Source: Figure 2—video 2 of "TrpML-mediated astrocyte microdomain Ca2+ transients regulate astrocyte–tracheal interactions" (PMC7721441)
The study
The authors film small, local calcium signals near the membrane of astrocytes in the Drosophila larval central nervous system, and test which ion channels, transmitters and chemical conditions affect them.

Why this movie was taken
It is the wild-type recording in a test of sensitivity to reactive oxygen species. The central nervous system was dissected from an early third-instar larva and its ventral nerve cord filmed live on a spinning disk confocal with a 40X water dipping objective, in a single focal plane. By the paper's general methods, astrocytes express the membrane-tethered calcium sensor myr-GCaMP5a (shown in grey, brighter when calcium rises). About halfway through (~3 min), 100 µl of buffer with hydrogen peroxide is added directly to the preparation (final 0.1 mM); a label reading "hydrogen peroxide" is printed in the later part. One panel; the printed clock runs from 0 to 357 s over 169 frames, so about 2.1 s per frame if evenly spaced. No scale bar is visible in the frames supplied.

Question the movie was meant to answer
Does adding hydrogen peroxide change the local calcium signals in wild-type astrocytes, and if so how?

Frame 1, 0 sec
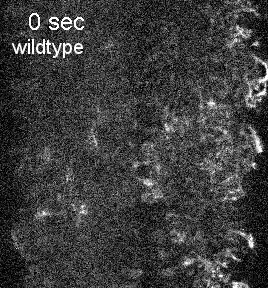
Astrocytes of the larval ventral nerve cord are being filmed at rest, before any peroxide. In fly larvae, their cell bodies sit around the neuropil, the synapse-rich core, and send finely branched processes into it, where they take up transmitters and lie close to synapses and the air-carrying tracheae. The myristoylated GCaMP5a sits on their membranes, so it reports calcium just beneath the surface, including in branches too thin to resolve singly. Other work on these cells describes brief, local "microdomain" rises that depend on calcium entering from outside and largely persist when neuronal firing is blocked. TRP-family channels, some sensitive to reactive oxygen species, are candidate entry or trigger routes. Adding hydrogen peroxide asks whether an oxidant alone can drive these signals.

At 0 s most of the astrocyte network is dim, consistent with low resting calcium, and only scattered small patches within the neuropil stand out, so no tissue-wide calcium rise is under way. Some patches may be microdomains caught mid-event, but one frame cannot separate them from places where labelled membrane is dense. The sharp curved segments and loops along one edge are probably astrocyte membrane at the neuropil border, perhaps wrapping cell bodies or larger processes, where stacked membrane alone could look bright.

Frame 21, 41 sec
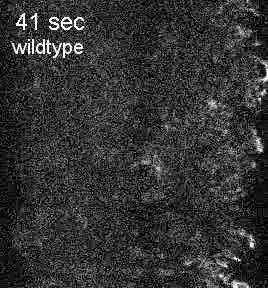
The astrocytes are producing spontaneous, local calcium signals before any peroxide arrives. Neighbouring parts of the network rise and fall independently: one midline-side patch bright at 0-4 s has faded by about 8 s, while membrane just beside it brightens later and is still up at 41 s. On the opposite side of the cord, a patch already lit at the start strengthens to a peak around 23-26 s and is nearly gone by 41 s. Of two others near it, one fades by about 34 s and the second only by about 41 s, while a thin process lit from the start goes dark by 27 s. This mosaic fits brief calcium entry through channels in single branches, with pumps and exchangers probably clearing it before it spreads; no wave crosses the tissue.

The curved border segments and one small neuropil spot persist throughout, so they are better read as dense labelled membrane or steadily raised calcium than as brief events. The border and the faint background also dim together on both sides of the cord, by roughly a fifth. That shared dimming could be photobleaching, slight focus drift or a small tissue-wide fall in calcium, and this stretch cannot separate them.

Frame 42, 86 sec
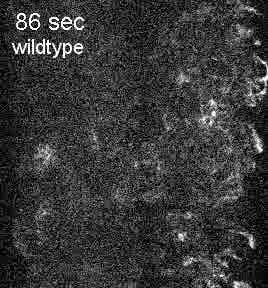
The astrocytes enter a busier spell of local calcium signalling, still without peroxide. One lateral neuropil patch, lit at 41 s, drops to about half its contrast at 58-62 s, recovers by about 68 s and is joined by adjoining spots by 80-86 s. This suggests a site that can fire repeatedly, with the later event reaching neighbouring branches, probably by renewed channel opening after calcium has been cleared.

Other sites keep their own timing. A nearby patch appears around 58-63 s, is strongest at 72-80 s and is still up at 86 s, and a compact spot brightens only from about 83 s. Midline-side membrane flares briefly at 57-62 s and is dim again by 66 s. On the opposite side, two sites that had gone dark signal again: a thin process from about 53 s, and the patch that had faded by 41 s, which stays dark to about 59 s, builds from 63 s and is fully lit by 80 s. Several sites overlap but no front links them, so separate local entry remains likelier than a travelling wave.

The border membrane and background brighten again too, so steady bleaching becomes a weaker explanation for the earlier dimming, and a focus shift may add to the apparent increase. Any peroxide effect must exceed this spontaneous variation.

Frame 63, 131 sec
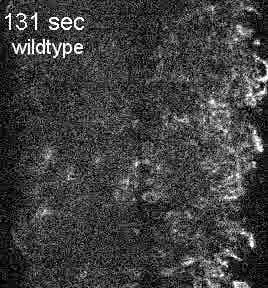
The astrocytes continue spontaneous signalling, and the active sites turn over without any peroxide. The compact spot seen at 86 s peaks at about 91-100 s, then falls away by 108-110 s. The patch on the opposite side holds to about 104 s, drops by half by 110 s and brightens again from about 120 s, its third active period. These declines within about 10 s fit local entry stopping and pumps or exchangers clearing calcium.

Other membranes take over. A small spot nearer the midline appears by 101 s and is gone by about 120 s; an arc of membrane beside it is strongest around 116-122 s, perhaps a process curving around an unlabelled profile. On the opposite side another spot flashes at about 97 s and is gone within some 15 s. The patch next to the recurrent lateral one dims at 104 s and flares again at 110-123 s. Branches near the lateral border brighten from about 97 s and stay raised at 131 s. The recurrent lateral patch stays active to 122 s, then looks weaker and more diffuse, so local events can differ greatly in duration. Signal still does not spread across the network as a front.

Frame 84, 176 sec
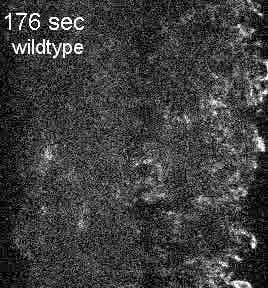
The astrocytes end this stretch with their spontaneous calcium signalling still local; the bright-border side grows quieter late, the opposite side does not, and the peroxide label has not appeared. Lateral branches in one neuropil patch are most active around 139 s, then decline unevenly to a small bright remnant by 169-176 s. A short stretch of membrane on its midline side dims by about 146-152 s and is bright again from about 161 s, which suggests another site able to signal repeatedly.

On the opposite side, a compact spot is up at 139-148 s and gone by about 155 s, while a different one emerges from about 160 s and is still strengthening at 176 s. The recurrent patch there stays lit throughout. The same place was dark at 45-59 s, so dense membrane alone cannot explain it; it is better read as calcium held up for tens of seconds. This independence still favours channel opening and clearance within single branches over a shared signal.

From about 160 s the outlines of membrane across the field also change more than at any earlier time, so the tissue or focal plane probably shifts, and the quieter look on one side need not be physiological. This variable, patchy activity is the baseline for peroxide.

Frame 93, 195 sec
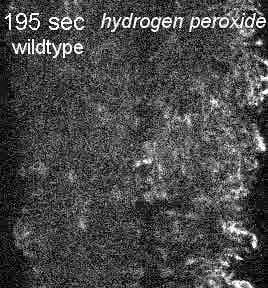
Peroxide has now been added (its label is on by 180 s), and over these first ~15 s the astrocytes keep signalling locally while their overall signal begins to climb. Brightness above background rises by about a quarter on the bright-border side, with the midline-side patch and the neuropil beside it leading, and by nearly a tenth on the opposite side. The rise is graded and no front crosses the tissue. It could be the start of a calcium response, but it begins as the solution goes in and as membrane outlines shift, so movement of the tissue through the focal plane could produce part of it.

Local events go on. On the opposite side, the patch held up since about 120 s fades by 185 s and is gone by 189 s, while the spot that emerged before the label stays lit. A patch at the outer edge is clear by 182-186 s and then becomes more diffuse, and a separate pair of spots appears at 184 s and is nearly gone by 193 s; one of them sits where a spot flashed at 139-148 s. Such brief events resemble the baseline.

One border segment also brightens and extends toward the neuropil. It begins by 178 s, before the label, and the same place brightened at times before peroxide, so peroxide is not its obvious cause. A peroxide response is not yet separable from spontaneous variation and movement.

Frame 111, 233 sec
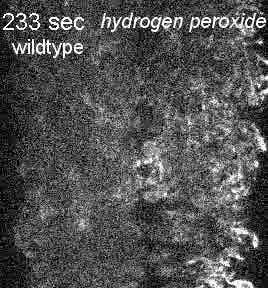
Between roughly 15 and 50 s after peroxide, the astrocytes raise their calcium signal across most of the field, strongest on the bright-border side, without a travelling front. Brightness above background climbs by about another fifth on both sides of the cord. The bright-border side shows it as more branches lit between the central patch and the border, with a cluster of lateral processes strengthening by 220-233 s; the opposite side shows mostly a diffuse glow around few distinct spots. In the central patch, membrane around an unlabelled profile stands out as a nearly complete ring by 227-233 s; the profile could be a trachea or neurites.

Brief events continue on top of this: a spot beside the central patch appears at 199 s, peaks at about 202 s and is gone by 214 s. The border segment that had extended toward the neuropil recedes from about 218 s, so membrane is not brightening uniformly.

This build-up fits peroxide reaching the tissue and opening oxidant-sensitive channels at more sites. TRPML is one candidate; in mammalian cells oxidants open it on lysosomes and release stored calcium (PMC4931332), so release inside the cell is possible as well as entry. A slow brightening was already under way before peroxide and the focal plane may have moved, so a peroxide response is suggested rather than established.

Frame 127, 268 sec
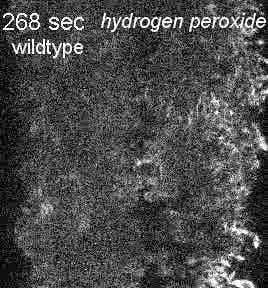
About a minute after peroxide, the astrocytes reach their highest overall signal so far, about 1.5 times the late pre-peroxide level on the bright-border side and 1.4 times on the opposite side, then partly retreat on both. By 240-244 s, many branches between the central patch and the border are lit together, including thin, thread-like processes that were barely visible at 233 s. From about 250 s the signal falls, most in the midline-side membrane: the central ring weakens and is reduced by 268 s to a short arc with faint remnants, while many lateral branches remain visible though dimmer.

A shared decline with local differences fits calcium falling across the network while entry or release continues in some branches; the membrane pattern stays much the same, so a large focus change is unlikely, though a small one could contribute.

On the opposite side discrete events remain few. One spot is lit at 236-248 s and gone by 255 s, in the same place as spots at 139-148 and 184-190 s, so this site fires repeatedly both before and after peroxide. A patch near the outer edge strengthens from 244 s and persists, while the spot beside it dims only slightly. Peroxide has therefore not produced a uniform, locked rise. More branches being active together supports oxidant-enhanced calcium signalling, but does not prove it.

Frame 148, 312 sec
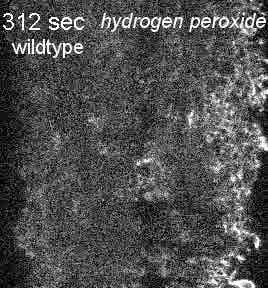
The astrocytes continue the decline that began near 250 s, reach a low at about 280-290 s, and recover by 301-308 s, about two minutes after peroxide. Both sides of the cord take part: signal falls to about 1.2 times the late pre-peroxide level, then returns to about 1.4 times on the bright-border side and 1.3 times on the opposite side, easing again by 312 s. The central patch keeps a partial ring through the low and refills by 297-305 s, and lateral branches are broadly lit again from 297 s. Such recovery argues against peroxide having damaged the membranes or locked calcium high. The two sides move together within a few seconds, which local branch-by-branch signalling does not explain; a shared drive on the astrocytes or a brief focus change could.

One short process midline-ward of the lateral network, already raised since about 180 s and weaker at 260-290 s, strengthens again from 293 s and stays bright at 312 s when the rest is easing, which focus alone would not readily explain.

On the opposite side, the outer-edge patch active at 268 s is largely gone by 295 s, another is lit only around 280-290 s, and faint new spots emerge by 312 s. Distinct signals there remain sparse and local.

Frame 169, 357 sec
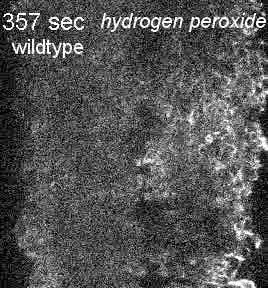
The astrocytes dip once more and then end the recording with raised, widespread signal, about three minutes after peroxide. Both sides of the cord are dimmest near 320 s, at about 1.2 times the late pre-peroxide level, climb together from about 327 s, and hold near 1.4 to 1.5 times from 340 s to the end. The strongest gain is in the neuropil between the central patch and the lateral branches, where faint signal fills in from 327-336 s and remains at 357 s, as if more fine processes there carry raised calcium. The short process that strengthened at 293-308 s stays bright through both dip and recovery. One lateral spot strengthens from about 336 s into a tiny ring, perhaps membrane around a neurite or fine trachea.

On the opposite side, one site is lit from about 325 s to 340 s and gone by 345 s, so brief events still occur and clearance still works there, but most of that side shows only a diffuse glow.

Overall, these cells show a graded rise with slow ups and downs shared by both sides, overlaid with local events, and no travelling wave. That fits oxidant-sensitive channels letting in or releasing more calcium, TRPML being one candidate, but brightness alone cannot exclude a change of focal plane when the solution was added. Counting discrete events and comparing with a channel mutant would test this.

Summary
Astrocytes of the larval nerve cord send fine processes through the neuropil. Myr-GCaMP5a reports calcium just beneath their membranes. From 0 to about 178 s, before peroxide, they signal spontaneously in small patches that rise and fade independently. Some last about 10-20 s, others tens of seconds, longer than the ~4 s average reported for these cells in intact second-instar larvae (PMC5348542), although one frame every 2.1 s misses the shortest events. Activity varies: 35-50 s is quiet and 63-105 s is busy. Overall signal also drifts, falling to about 40 s and then slowly rising. No wave crosses the tissue.

Peroxide is labelled from 180 s. Signal on both sides of the cord then climbs as a graded rise, to about 1.5 times (bright-border side) and 1.4 times (opposite side) the late baseline near 244 s. It sinks to about 1.2 times at 280-290 s, recovers by 301-308 s, dips again near 320 s and ends high from 340 s. The two sides move together. Resolved branches are lit mainly on the bright-border side; the opposite side is mostly diffuse. Brief events still start and end, so the cells are not locked in calcium overload.

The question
Partly. After peroxide, wild-type astrocytes become brighter overall and more branches are lit together; compare 86 and 176 s with 244, 289, 301, 320 and 357 s. Countable local events rise about 1.3 to 1.9-fold in the first minute at permissive thresholds, little at strict ones, and fall back to or below baseline after 240 s. So this recording supports an early, modest increase in local signals and a longer graded rise.

The companion movies sharpen this. An untreated wild-type cord keeps a steady event rate for six minutes. In the paper's trpml mutant, peroxide is also followed by a sustained rise in brightness, but the image jumps as it is added and discrete events nearly disappear. A general brightening is therefore not specific to TRPML and may include movement; the increase in local events is the better sign of an oxidant response, and it is missing in that one mutant recording. In mammalian cells TRPML1 is a lysosomal channel opened by oxidants (PMC4931332), so stored calcium may contribute as well as entry.

Certainty is limited: baseline activity surges too, the membrane pattern shifts at about 160-180 s, the cord drifts slowly sideways, and there is no buffer-only control here. Event counts across many animals with vehicle controls are needed.

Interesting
1. Some sites signal repeatedly. One patch on the opposite side is lit at 0-30 s, dark at 45-59 s, lit at 65-105 s and again from about 120 to 183 s; another place flashes at 139-148, 184-190 and 236-248 s, before and after peroxide. They may hold clustered channels or receive repeated local cues. Fairly sure; map event positions over longer recordings and co-label candidate channels.

2. Signal outlines unlabelled profiles: the central ring at 227-233 s, and a tiny lateral ring from about 340 s. Astrocyte membrane may respond where it wraps tracheae or neurites. The outlines are fairly clear, their identity is not; co-label tracheae, neurites and a calcium-insensitive membrane marker.

3. The two sides of the cord brighten and dim together, more tightly after peroxide (detrended correlation about 0.85) than before (about 0.6), with dips near 285 and 320 s. A shared drive such as a neuromodulator could pace many astrocytes, but small focus changes would look alike. Low confidence in a biological cause; image volumes with a second, calcium-insensitive membrane marker.

